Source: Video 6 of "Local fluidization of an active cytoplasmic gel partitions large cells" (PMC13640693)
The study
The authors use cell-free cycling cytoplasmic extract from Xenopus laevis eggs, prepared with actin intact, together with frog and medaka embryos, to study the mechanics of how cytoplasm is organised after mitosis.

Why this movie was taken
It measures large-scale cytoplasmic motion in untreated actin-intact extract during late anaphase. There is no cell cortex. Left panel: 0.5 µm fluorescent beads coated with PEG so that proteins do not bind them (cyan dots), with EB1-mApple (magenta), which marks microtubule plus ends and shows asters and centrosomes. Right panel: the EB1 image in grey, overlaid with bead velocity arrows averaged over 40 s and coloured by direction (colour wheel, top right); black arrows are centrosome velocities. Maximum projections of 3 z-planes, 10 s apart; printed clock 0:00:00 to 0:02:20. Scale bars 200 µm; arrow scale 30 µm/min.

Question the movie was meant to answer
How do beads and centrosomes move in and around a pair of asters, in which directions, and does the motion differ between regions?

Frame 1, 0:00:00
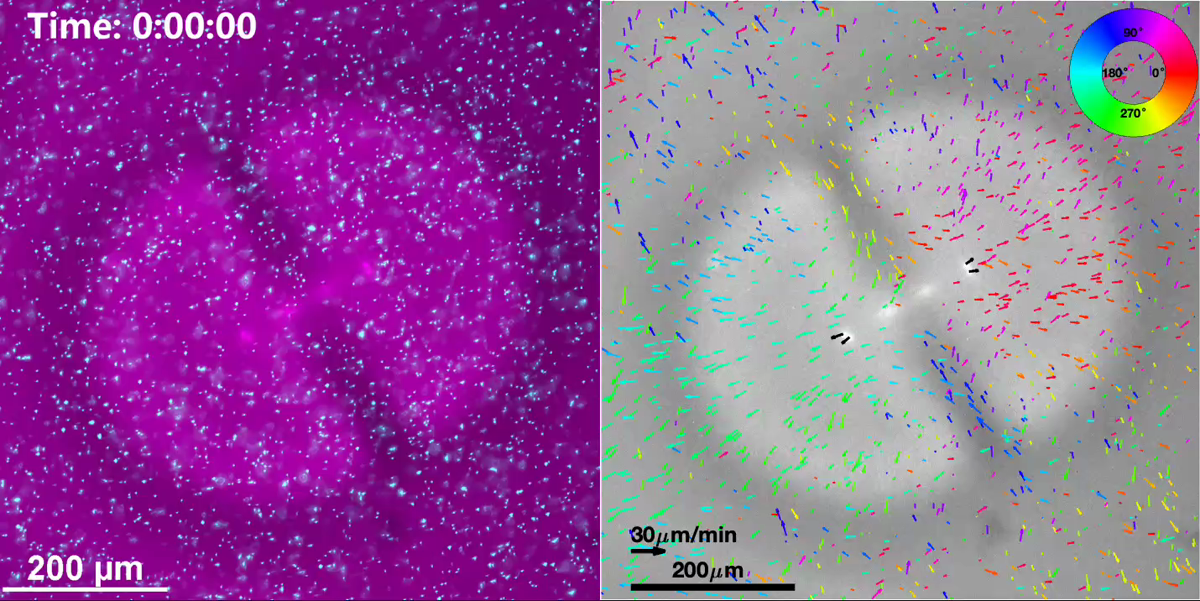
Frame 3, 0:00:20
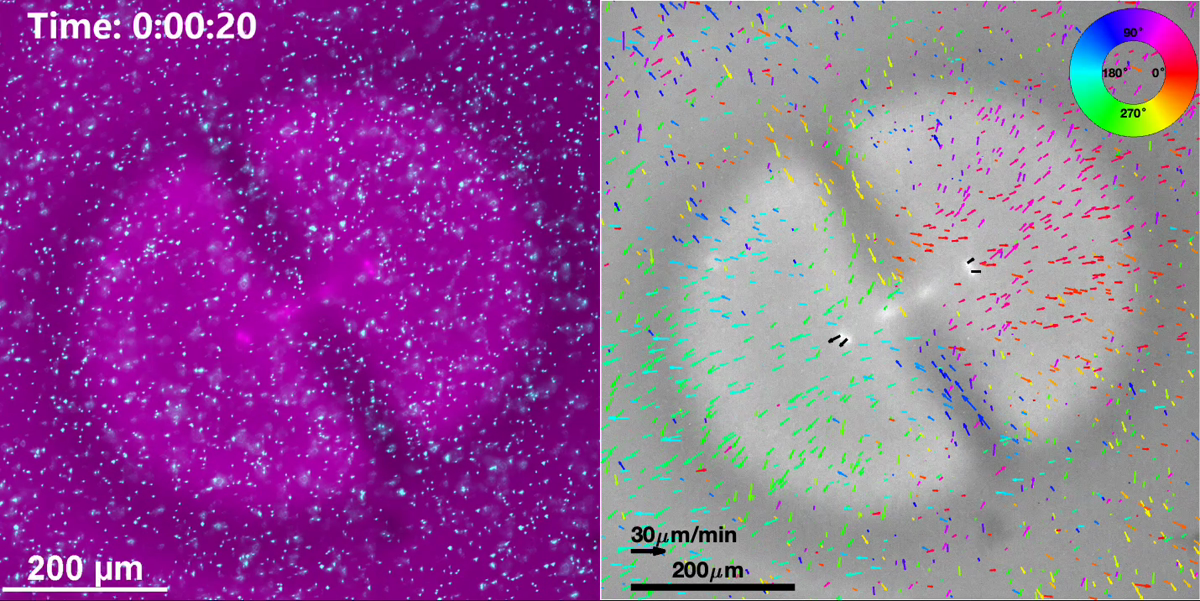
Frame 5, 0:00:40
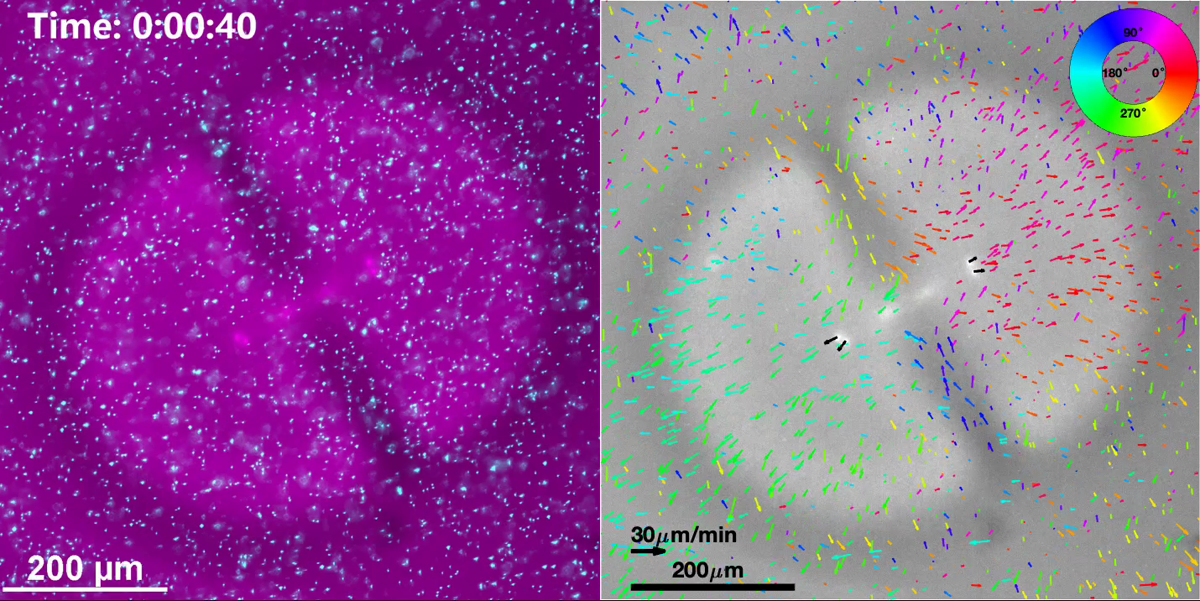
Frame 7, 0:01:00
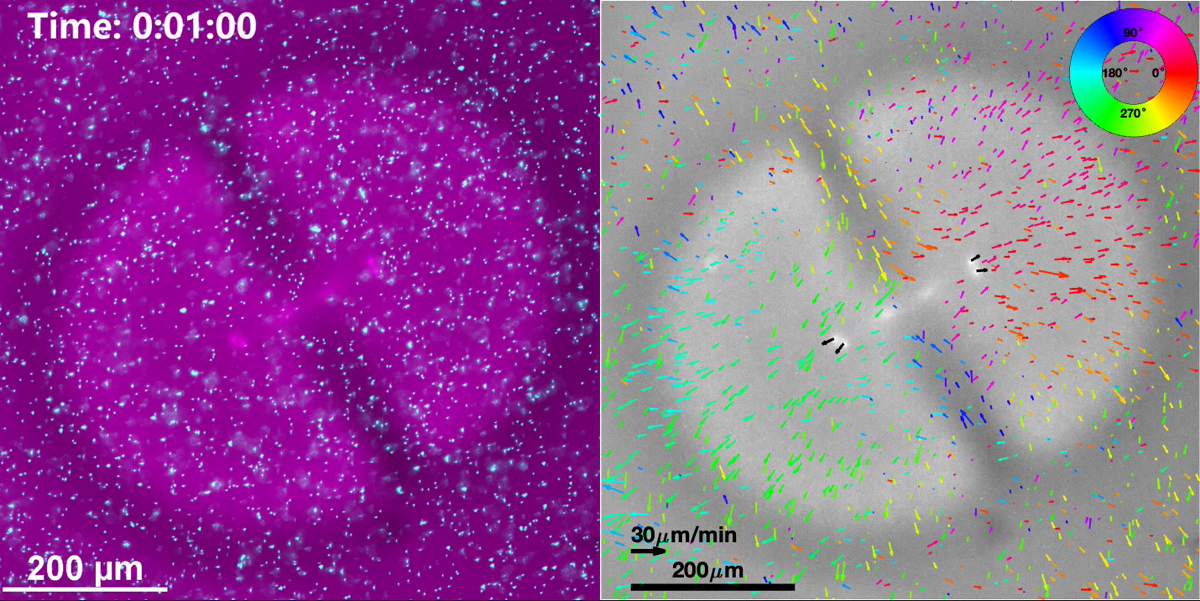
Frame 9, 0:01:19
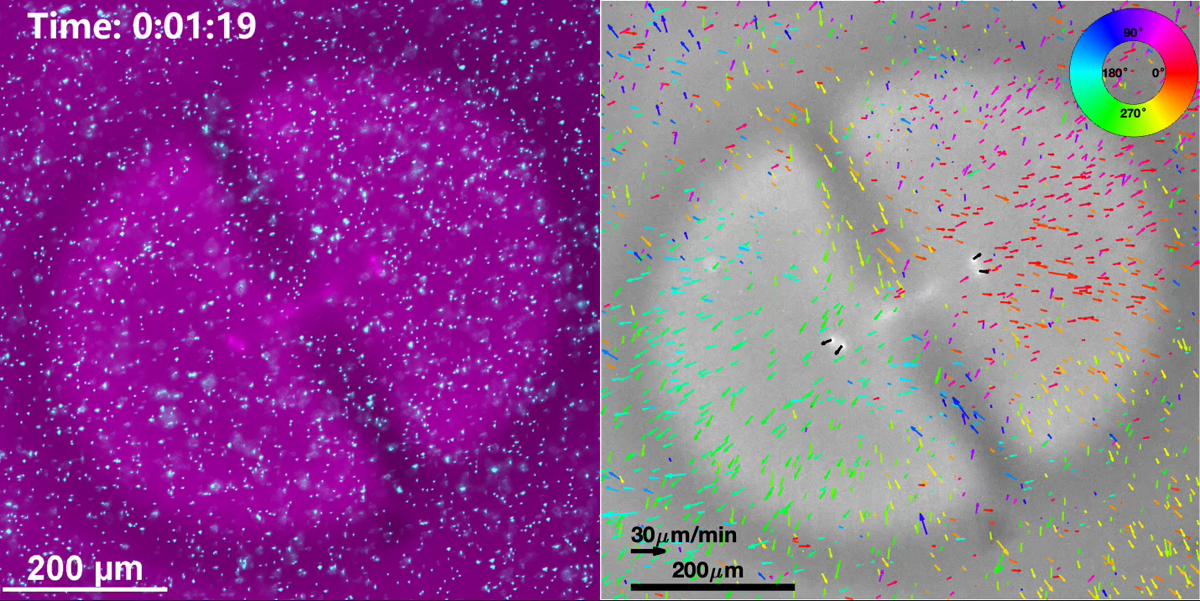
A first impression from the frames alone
Cytoplasm flows outward ahead of the growing microtubules, on one side much more than the other. Seen: from the first frame, beads beyond the lower-left EB1 edge stream outward in step with beads inside, with no visible jump at the border. Beyond the sister's far edge, beads are slow and partly follow the border. Inference: the moving unit may extend beyond the microtubules, through an actin or membrane gel, or pressure may push cytoplasm ahead. An aster pulling itself through a stationary medium would instead require a velocity step or backflow at its edge. EB1 marks only growing ends, so sparse microtubules beyond the visible edge are another explanation.

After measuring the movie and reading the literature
Cytoplasm flows outward past both asters' edges
In this one movie, cytoplasm moves outward beyond the visible microtubule edge of both asters (7 of 7 far-side sectors on each side), more slowly than inside; much of the apparent difference between sides goes when a probable field-wide drift is subtracted, but one flank of one aster still slows more sharply.

After division, two sister asters in frog egg extract move apart. The first reader saw cytoplasm streaming ahead of the lower-left aster's microtubules, much more than ahead of its sister. What would settle the cause (labelled tubulin, actin or myosin perturbation with beads, a second aster pair) was not available in the movies opened, so cause is untested and everything below rests on one aster pair.

The streaming is real. I re-tracked the beads and checked them by cross-correlation and a synthetic shift. Just beyond the EB1 edge, cytoplasm moves outward in 7 of 7 far-side sectors at the lower-left aster, and also in 7 of 7 at its sister, whichever drift correction is used. It is not in step: outside is slower than inside in 24 of 24 sectors. The EB1 edge advances at about 21-39 µm/min, so it is a growth front passing over cytoplasm that is already moving.

The one-sidedness is partly drift. The raw difference of 4.6±0.6 µm/min near the edge is accompanied by 3.0±0.4 deep inside the asters, as a bulk offset would give. Three drift estimates reduce the near-edge difference to 1.2-2.2±0.7, the 40-80 µm difference to 0-1.0±0.6, and reverse it at 80-130 µm. Against a drift-only account, the centrosome-midpoint drift has large errors, the even part of the flow is not uniform, and the fall in speed across the edge, which uniform drift hardly affects, is larger at the upper-right aster (about 3.5 against 2.2 µm/min). That excess sits on one flank; the other far sectors there resemble the lower-left side.

That the moving unit extends beyond the visible microtubules is reasonable but not proved. EB1 shows no second edge, and Lifeact in one companion frame shows no border, though illumination is uneven. Bead motion cannot separate a pulled gel from pressure-driven flow.

The paper holds most of the idea: actin-dependent coupling over hundreds of micrometres, including microtubule-free cytoplasm, and modelled flow through the whole cell. It sets bulk movement to zero in ensemble profiles. Pelletier et al. 2020 had described co-movement and expected flows outside asters. I could open no figure, so Fig. 4c-d may already show the profile. What remains is a measured profile across the far edge, and a hint, at 1 of 2 asters, that speed dips around the growth front and recovers beyond it.

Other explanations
These are not all exclusive, so the figures do not sum to 1.

1. Pressure-driven flow in a viscous fluid with no gel needed: about 40% as a main contributor. For: the paper's Stokes simulation shows outward x velocity across most of the domain, and the slow-down outside fits. Against: the paper says LatB abolishes the coherent flow. Bead motion here cannot separate the two.

2. Real one-sided mechanics (neighbouring aster, boundary, thickness, actin density): about 35% for the residual. For: near-edge LL excess of 1.2 to 2.2±0.7 after drift removal and the steeper drop at UR 330-30°; the even part of the flow grows along the axis from -0.8 to -2.4 µm/min, so it is not a purely uniform drift. Against: sign reverses at 80-130 µm; three other UR sectors match LL. Nothing outside the field can be seen.

3. Sparse microtubules beyond the EB1 edge: about 10%. EB1 falls to a dark rim with no second edge, but no tubulin channel exists, so it is not excluded.

4. Tracking or display artefact: under 3%.

5. Aster pulling through a static medium: not supported, since the medium ahead moves outward in 14 of 14 far sectors. Velocities down to about -2 µm/min occur only in the sectors beside the upper-left mouth of the midplane, where inflow is expected. The slower rim is compatible with some local inward pull.

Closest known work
Nearest: PMC7759381 (Pelletier et al. 2020, eLife; passages opened). Same: outward co-movement of microtubules, ER, organelles, F-actin, keratin and fluorescein; hydrodynamic and compensatory flows expected outside separating asters, with inward flow measured along the interaction zone; forces outside the aster suspected of causing drift; an inward organelle burst at the growing periphery. Differs: no inert-bead speed profile past the far edge in the passages read.

PMC13640693 (source, opened): same data and the same idea of a gel reaching beyond microtubules.

What is left as new: a velocity profile across the far EB1 edge in one movie, with the drift separated from it.

PMC12979205 (opened): passages found concern aster stability, not this flow. PMC10911390 and PMC5838244: search abstracts only, not opened.

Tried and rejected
Tracking artefact and repeated frames: rejected. Static cytoplasm beyond the sister: rejected, 7 of 7 sectors move outward. Drift as the whole cause of the asymmetry: rejected as complete, since a near-edge excess and a steeper UR flank remain. My own earlier wording that drift explains nearly all of it: narrowed. Replication in the needle movie: no pre-stretch flow. Lifeact border: none seen in one frame, limited by illumination.

